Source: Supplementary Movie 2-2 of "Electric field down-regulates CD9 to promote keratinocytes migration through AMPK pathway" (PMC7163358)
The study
The authors apply a direct electric field, similar in strength to the field at a skin wound, to cultured keratinocytes (skin epidermal cells) and test whether the membrane protein CD9 and AMPK signalling have a part in how the cells respond.

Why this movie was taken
It is the control for a CD9 overexpression experiment. HaCaT cells (a human keratinocyte line) were infected with the empty adenovirus vector (Ad-GFP, without CD9), plated on a slide and filmed in a 200 mV/mm field. Companion movies show the same cells without a field, and CD9-overexpressing cells with and without it. Single panel, greyscale transmitted-light view; no fluorescence is shown. One frame every 5 min for 3 h (37 frames). No scale bar or clock is printed, and which side of the image faces the cathode is not marked.

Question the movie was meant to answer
How do control-vector keratinocytes behave during 3 h in the field, in terms of movement, speed, direction and shape?

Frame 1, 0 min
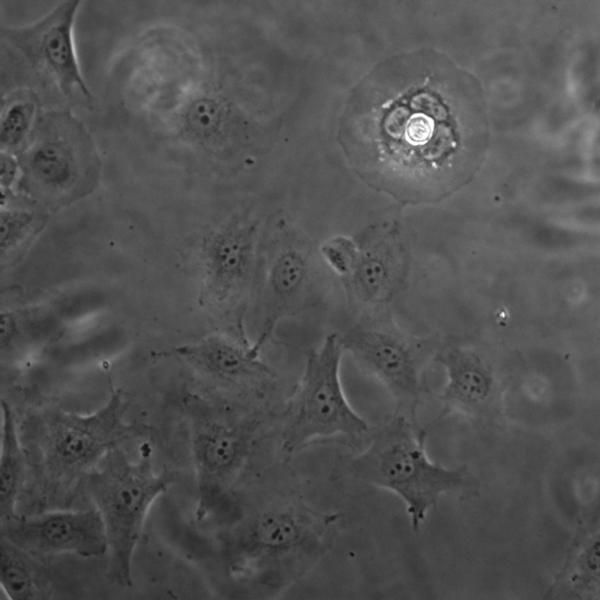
The cells are HaCaT keratinocytes, spread on a slide and carrying the empty Ad-GFP vector, so they show how the line behaves without added CD9. A crawling keratinocyte pushes out an actin-driven lamella, grips the substrate through integrins and pulls its rear free. In other work, wound-strength fields bias this cycle, usually sending keratinocytes toward the cathode, probably by polarising membrane receptors and downstream signalling. CD9 is a tetraspanin that associates with integrins, so its level could alter adhesion or steering; this control gives the baseline for that test.

At the start the cells are well attached and thin, their nuclei marked by dense nucleoli. Many touch neighbours in a loose group, while open substrate leaves others room to crawl. Several are angular, with concave edges strung between pointed attachments, which suggests contractile tension, and some have narrow tails. Their long axes and tails point in different directions, so no shared polarity is evident yet. One very large cell has a thin lamella all around it, a radially symmetric, unpolarised state; about three nucleus-like bodies surround a refractile sphere, so it is probably multinucleate, perhaps with an engulfed cell or a vacuole. A single frame cannot show speed or direction.

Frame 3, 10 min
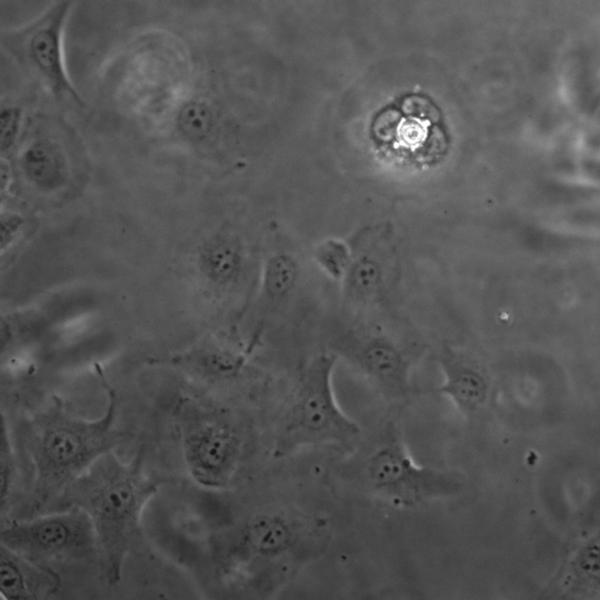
Ten minutes in, the keratinocytes are releasing and reshaping their adhesions but not yet travelling. Nearly all nuclei move by the same small amount as marks on the substrate, which is stage drift, so no common direction toward either electrode has emerged.

The clearest change is rear release. One cell in the lower group keeps its long tail through 5 min, then loses it by 10 min, leaving a rounded, folded margin while its nucleus stays put. Its multi-pointed neighbour also draws in a short tail. Probably actomyosin tension has overcome the integrin grip there.

Elsewhere, a cell at the group's edge pulls back its margin around a thin strand ending at a fixed spot, more like a retraction fibre than new outgrowth. The outermost cell is now tethered to its neighbour by a narrow bridge. Unstimulated cells may do the same.

The giant cell stays in place and symmetric; its lamella fades, probably because focus shifted, so this isn't evidence of retraction.

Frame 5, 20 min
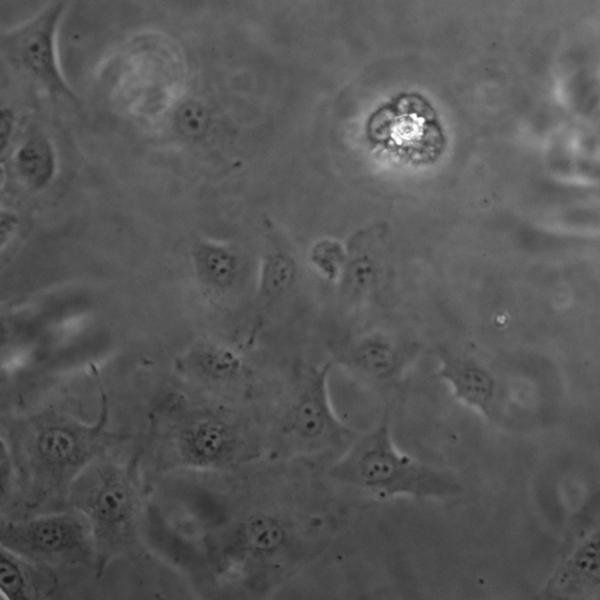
The keratinocytes are beginning to translocate, but each is going its own way. Once stage drift is discounted, the outermost cell makes the clearest advance, a little over half a nuclear length since the start. Its narrow bridge to its neighbour thins by 15 min and is gone by 20 min, but a broader arm above the bridge still joins the two cells. The outermost cell meanwhile pulls its rear into a scalloped, concave edge as its nucleus shifts outward, away from the group. Losing one of its two tethers probably eased that advance.

The lower cell that had dropped its tail flattens its folded margin, and its nucleus now shifts away from the retracted edge, so body movement follows rear release with a lag. Other cells mainly contract: one at the group's centre withdraws a side arm, leaving a residue at its old tip, and one at the far edge loses its broad lamella and becomes compact.

These shifts are small and point in different directions, so no field-wide bias shows by 20 min. Steering may simply need longer. The giant cell barely moves, and its refractile body becomes more irregular, which vacuole remodelling or focus could explain.

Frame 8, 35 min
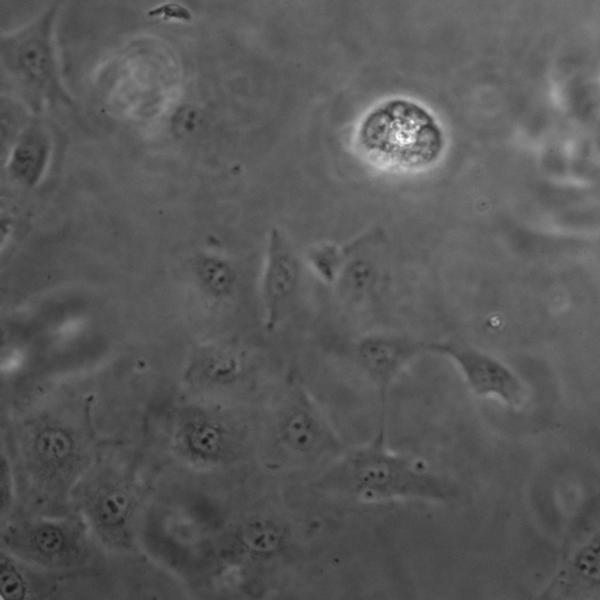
Individual keratinocytes are moving, mostly by pulling in their trailing parts, but still without a shared heading. The outermost cell is the clear leader: after allowing for drift, its nucleus has gone about two thirds of a nuclear length further from the group in 15 min and its body has elongated along its path. The broad arm that still joined it to its neighbour has been drawn into a thin tail.

That neighbour and the multi-pointed cell below it are also separating, drawing their contact into a long strand. Probably adhesion at the junction holds while actomyosin pulls the bodies apart. At the group's edge, the thin strand finally lets go: its tip withdraws steadily toward its cell. In the upper row, one cell shifts away from its pulled-back edge, leaving a residue, while the next slides sideways and becomes a spindle. These headings diverge, so a field bias is not evident by 35 min.

The giant cell stays put, but its lobed centre becomes a smooth, haloed dome, suggesting rounding, though focus has shifted too.

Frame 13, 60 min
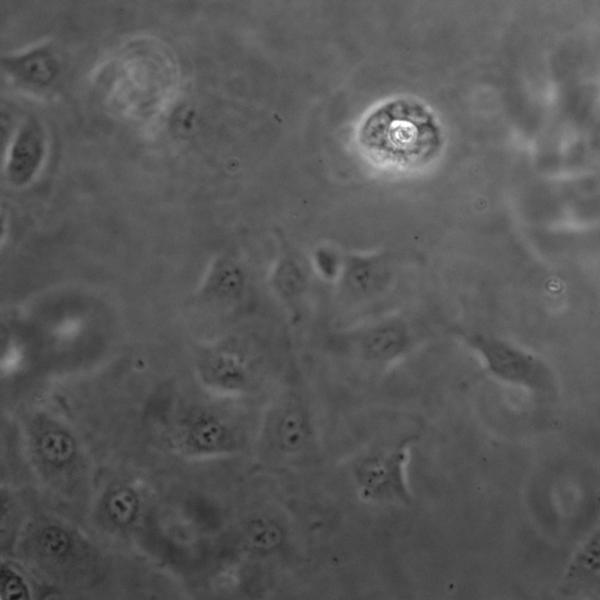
Tension between the keratinocytes is now breaking their links, and the freed cells pull in what trails. The long strand to the multi-pointed cell persists at 40 min and is gone by 45. That cell also reels in its long tail, which is gone by 50 min and leaves a concave edge, yet its nucleus stays put: contraction without travel. Its former partner shifts away from the break and lengthens sideways. Probably actomyosin pull outlasts junctional and integrin grip.

The outermost cell shows a fuller cycle. Its rear spreads into a concave edge between two anchored corners, then one corner releases by 60 min as the body advances, still less than about one nuclear length in 25 min.

With almost no drift, most nuclei, in the upper row, the lower group and at the far edge, now edge to the leader's side, few by more than a third of a nuclear length; one lower cell goes the opposite way. This is the first sign of a bias shared across cells, still too small to credit to the field.

The giant cell stays put; its refractile inclusion becomes round again, fitting a vacuole or engulfed body.

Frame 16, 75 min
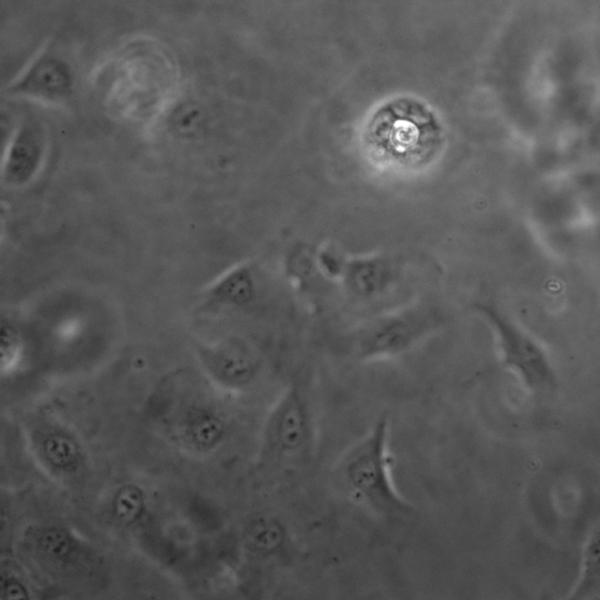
A shared heading is becoming clearer among the keratinocytes, although many still barely move. With the substrate marks fixed, the leader, three of the upper-row cells, the leader's neighbour and a cell at the far edge all shift their nuclei to the leader's side, most by less than a nuclear length. That strengthens the earlier hint of bias and fits a slow response to the field, but without the electrode side or the no-field movie it isn't proof.

Two cells show front and rear at work. The upper-row cell nearest the leader carries a thin, curved lamellar edge on that side by 70 min, probably actin-driven. The leader and its neighbour share a continuous arched contact at 65 min that is gone by 70; the freed tail then draws in and the leader's body swings more upright.

The multi-pointed cell goes the other way, its concave edge lengthening between two anchored tips, so tension and anchorage can override any common cue. The giant cell stays put but looks rounder.

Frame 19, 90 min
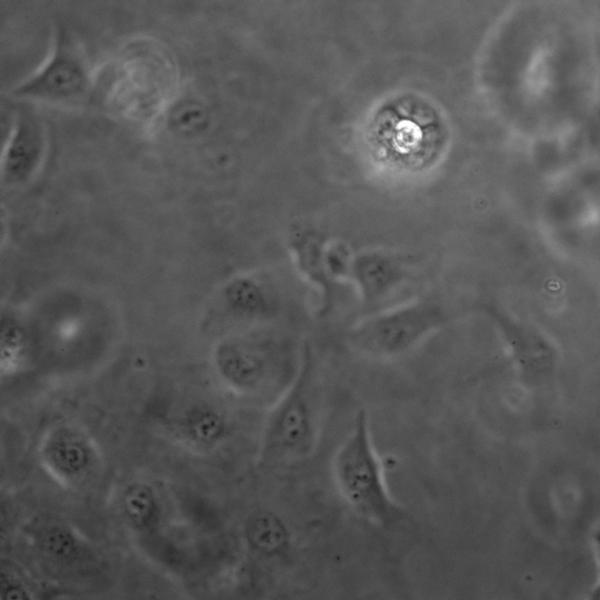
The keratinocytes are now polarising more consistently along one axis: several release their rear on the side away from the leader while their bodies move toward it. With substrate marks fixed, nuclei at the far edge, in the lower group and in the upper row shift to the leader's side, mostly by less than a nuclear length. None makes a comparable shift the opposite way, though several hardly move, so the bias strengthens but its link to the field is unproven.

The upper-row cell farthest from the leader and the cell below it lose their taut, pointed rears and become broad and rounded, with thin lamella ahead. Probably released tension lets actin-driven spreading dominate. Another cell instead extends a long process sideways from a nearly fixed nucleus, so protrusion need not carry the body along.

The leader and its neighbour are again joined by an arched strand from 80 min, so their contact is remade, or was never fully broken, and the leader flattens. The multi-pointed cell narrows into an upright spindle without travelling. The giant cell stays put.

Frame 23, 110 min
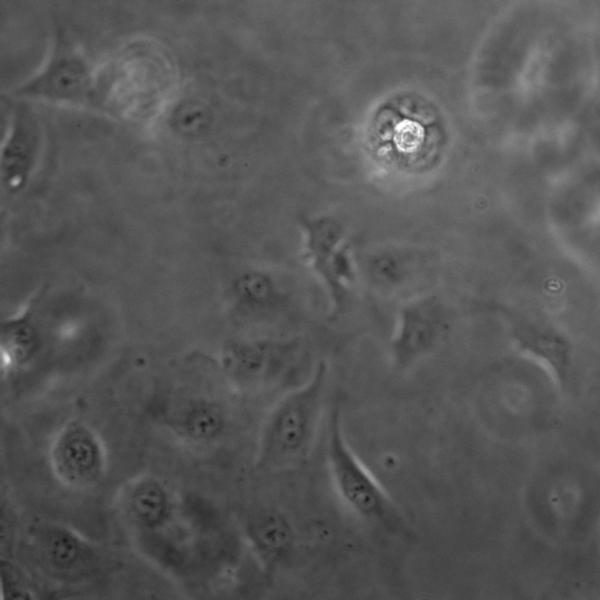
Most keratinocytes keep edging toward the leader's side, and the leader's neighbour shows best how that works: the rear lets go before the body follows. Its trailing margin starts to shorten by 100 min and collapses by 105 into a short concave edge. The nucleus then sits more than half a nuclear length further along, probably because actomyosin tension has overcome rear adhesion. The arched strand to the leader fades meanwhile, and the leader advances with a taut, curved rear.

With substrate marks fixed, smaller same-way shifts recur in the upper row, lower group and far edge, so the bias has now persisted across successive intervals. That fits directed migration, though the field's role still needs the no-field movie. Coupling is loose: one lower-group cell draws its tail toward the shared heading while its nucleus stays put. The compact far-edge cell does not follow either; a small bright globule appears at one end by 100 min, perhaps a bleb or vacuole.

The multi-pointed cell, pinched against a fixed particle until 95 min, comes free by 100 and straightens into a tilted spindle, its upper tip swinging away from the leader. Shape and local anchorage therefore still override any shared cue here. The giant cell stays put.

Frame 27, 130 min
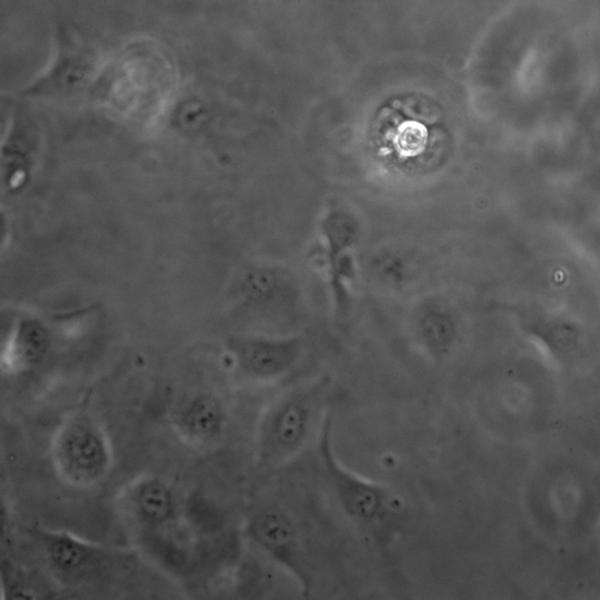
The keratinocytes keep advancing toward the leader's side, and the leader's neighbour now follows its rear release with respreading. Its taut, concave rear fades by 115 min and is gone by 120, leaving a broad, rounded cell whose nucleus travels a little over half a nuclear length in 20 min. Probably relaxed tension lets the margin flatten while adhesions re-form. In the upper row, a spindle slides past the small, compact, refractile cell that has sat beside it from the start, its nucleus going about half a nuclear length; a round refractile body swells on its rear flank, perhaps a bleb or remnant. The leader, the middle cell and a far-edge cell make smaller shifts. The middle cell also narrows from behind, leaving a dark dot at its former rear. With substrate marks fixed, this is sustained, slow directional movement, though the field's role remains unproven.

The multi-pointed cell reshapes differently: its spindle opens into a wedge with a concave edge between its tail and a new corner on the leader's side, while its nucleus moves mainly along its own axis. Several lower cells keep their nuclei nearly still despite taut new margins, so contraction alone does not carry a cell forward.

The bright globule on the compact far-edge cell grows, and that cell does not follow; blebbing or decline is possible. The giant cell barely moves.

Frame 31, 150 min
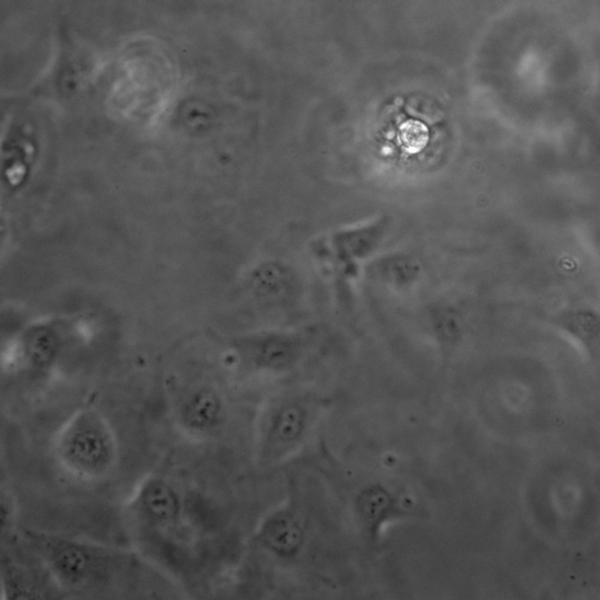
The keratinocytes keep drifting toward the leader's side while more of their rear anchors give way. With substrate marks fixed, the leader's nucleus gains more than half a nuclear length behind its taut, curved rear. Its neighbour and the upper-row cells make smaller shifts the same way, while a few lower cells barely move, so the bias persists but remains uneven.

The multi-pointed cell finally loses its long tail. The tail thins by 140 min and separates by 145, leaving a short strand near the next cell, while the body becomes compact and its nucleus edges toward the shared heading. Probably tension overcame that last strong grip. A nearby lower cell also thins its tail by 140 min and has parted from it by 145, leaving a short strand on the substrate; that tail pointed partly with the heading, so retraction isn't confined to rears.

The upper-row spindle beside the compact cell turns most clearly: it tilts by 140 min and then widens into a wedge toward the leader's side, while its rear end, with the refractile body, stays put.

The bright material on the compact far-edge cell breaks into several globules, and that cell still does not join the heading. The giant cell's centre hardly shifts.

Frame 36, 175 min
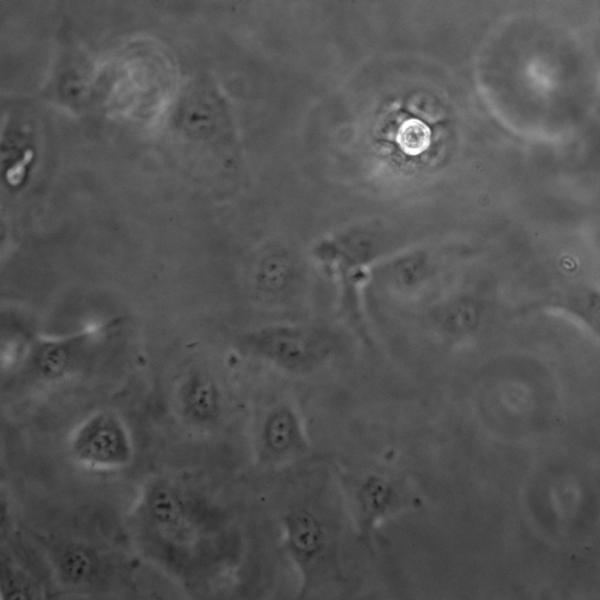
The keratinocytes keep migrating slowly toward the leader's side, and lower-group cells that had lagged now join in. With substrate marks fixed, one advances steadily by more than half a nuclear length, losing its short upper tail and leaving a curved, taut rear. Another draws in its pointed tip by about 165 min, moves about half a nuclear length and becomes a compact triangle. Probably adhesions renew as fast as actomyosin pulls them loose, giving even progress rather than jumps. The middle cell goes about as far and the leader's neighbour and upper-row cells less, while the leader begins to leave view.

The small compact cell in the upper row contracts between 155 and 165 min into a dense knot with taut bands running from it along its neighbours, so it seems to be pulled on rather than crawling.

One lower-group cell steadily backs the opposite way by about a third of a nuclear length as its edge on the leader's side tightens, so any guidance is a bias across cells. The multi-pointed cell loosens its concave edge but hardly travels. The giant cell's broad outline can be made out where it was at the start, supporting focus rather than retraction behind its earlier fading, and only its central body has crept slightly toward the leader's side.

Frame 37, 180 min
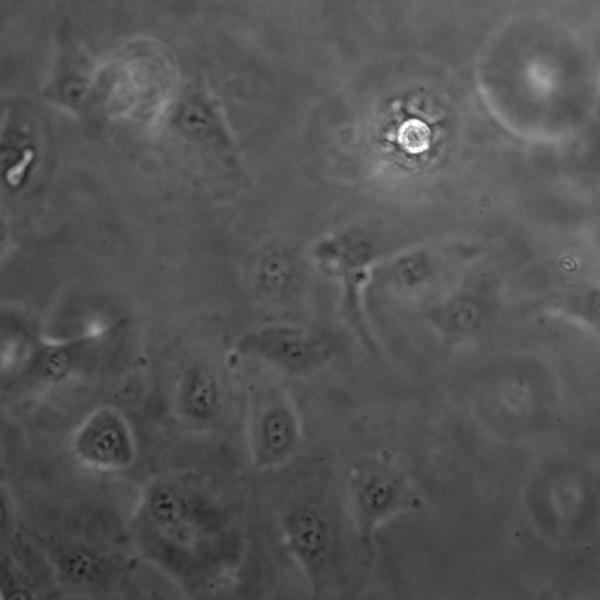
In the last five minutes the keratinocytes mostly keep creeping toward the leader's side while their margins change more than their positions. Substrate marks stay fixed, and several lower-group nuclei edge that way by only a small fraction of a nuclear length. The compact triangular cell rounds its corners, probably because its pointed adhesions have let go. The cell that had been backing away loses its corner on the leader's side and narrows into a smoother upright shape, its nucleus slipping slightly further back. The multi-pointed cell pulls its lower edge taut again between its tail and its leader-side corner. The giant cell does not visibly change.

Over 3 h, these control cells therefore show slow, uneven movement with a bias that became general by about an hour and then continued at roughly half a nuclear length per hour, without uniform alignment or shape. The giant cell's central body ends only a third to two thirds of an ordinary nuclear length to the leader's side, within an outline that has not clearly moved. In the companion vector movie without a field the cells wander with no common heading, which supports a field-guided response here, though each condition is a single field of view and the electrode polarity is needed to call it cathodal.

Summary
HaCaT keratinocytes crawl by extending actin-driven lamellae, gripping through integrins and pulling the rear free with actomyosin; those molecular roles are inferred here, since only transmitted light is shown. During the first 35 min the cells mostly released tails and stretched their contacts, and their bodies shifted in different directions. By 45 min the long strand to the multi-pointed cell had parted. By 60 min 13 of 16 tracked nuclei were displaced to the leader's side, and the shared heading was maintained to 180 min at about half a nuclear length per hour.

The leader's neighbour showed the cycle best: its rear collapsed at 105 min, its nucleus moved on, and it respread by 120 min. Other cells reshaped without travelling. The multi-pointed cell went from star to spindle to wedge, lost its tail at 145 min and ended within a nuclear length of where it began. The giant, probably multinucleate cell kept its place; only its central body crept, by a third to two thirds of an ordinary nuclear length. A compact far-edge cell grew bright globules from 100 min and never joined the heading. Tension and local adhesion therefore probably set when each cell moved, while a population-level bias emerged in where most went.

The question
Control-vector cells move slowly and unevenly, mostly one way. After allowing for early drift, the leader covers about five nuclear lengths by 150 min, before reaching the edge of the view; its neighbour, the middle cell and the upper-row cells cover about two to three in 3 h. Twelve of 16 nuclei end displaced toward the leader's side. The exceptions are one lower cell that ends displaced backward, the multi-pointed cell, the compact far-edge cell and one that moves mainly across the heading. Shapes vary among spindles, wedges and rounded cells, without common alignment. In the companion vector movie without a field, the same tracking finds movement but no common heading (15 of 33 moving patches toward that side, against 21 of 24 here). That supports a field-guided response, though from one field of view each. Keratinocytes usually go to the cathode (PMC4437307), but electrode polarity is needed to call this cathodal, and a scale for true speed.

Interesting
First, the outermost cell travels farthest, and cells deeper in the group generally less. Free space and fewer contacts may permit a stronger response, or this cell may simply be faster. Other work finds that epithelial sheets respond better than isolated cells (PMC10365154), so contact loss alone is a doubtful explanation. Confidence is moderate that the difference is real, from one group. Tracking isolated, edge and interior cells at several densities, with E-cadherin blocked, would test it.

Second, the shared heading is absent for about the first 35 min, becomes general by about an hour and then continues steadily. Receptor redistribution or loss of old adhesions may be limiting, or slow motion may merely need time to show. Confidence is low to moderate, because stage and focus also drifted early. Reversing the field, and imaging paxillin and myosin light chain during the delay, would separate these.

Third, the giant cell starts with lamella all round and never migrates as a whole, while its central sphere persists. It may fail to break symmetry because it is multinucleate or senescent, or hold an engulfed cell or vacuole. Its near-immobility is clear, but the cause is a guess. Nuclear, membrane and lysosomal stains, plus tracking of more such cells, would help.

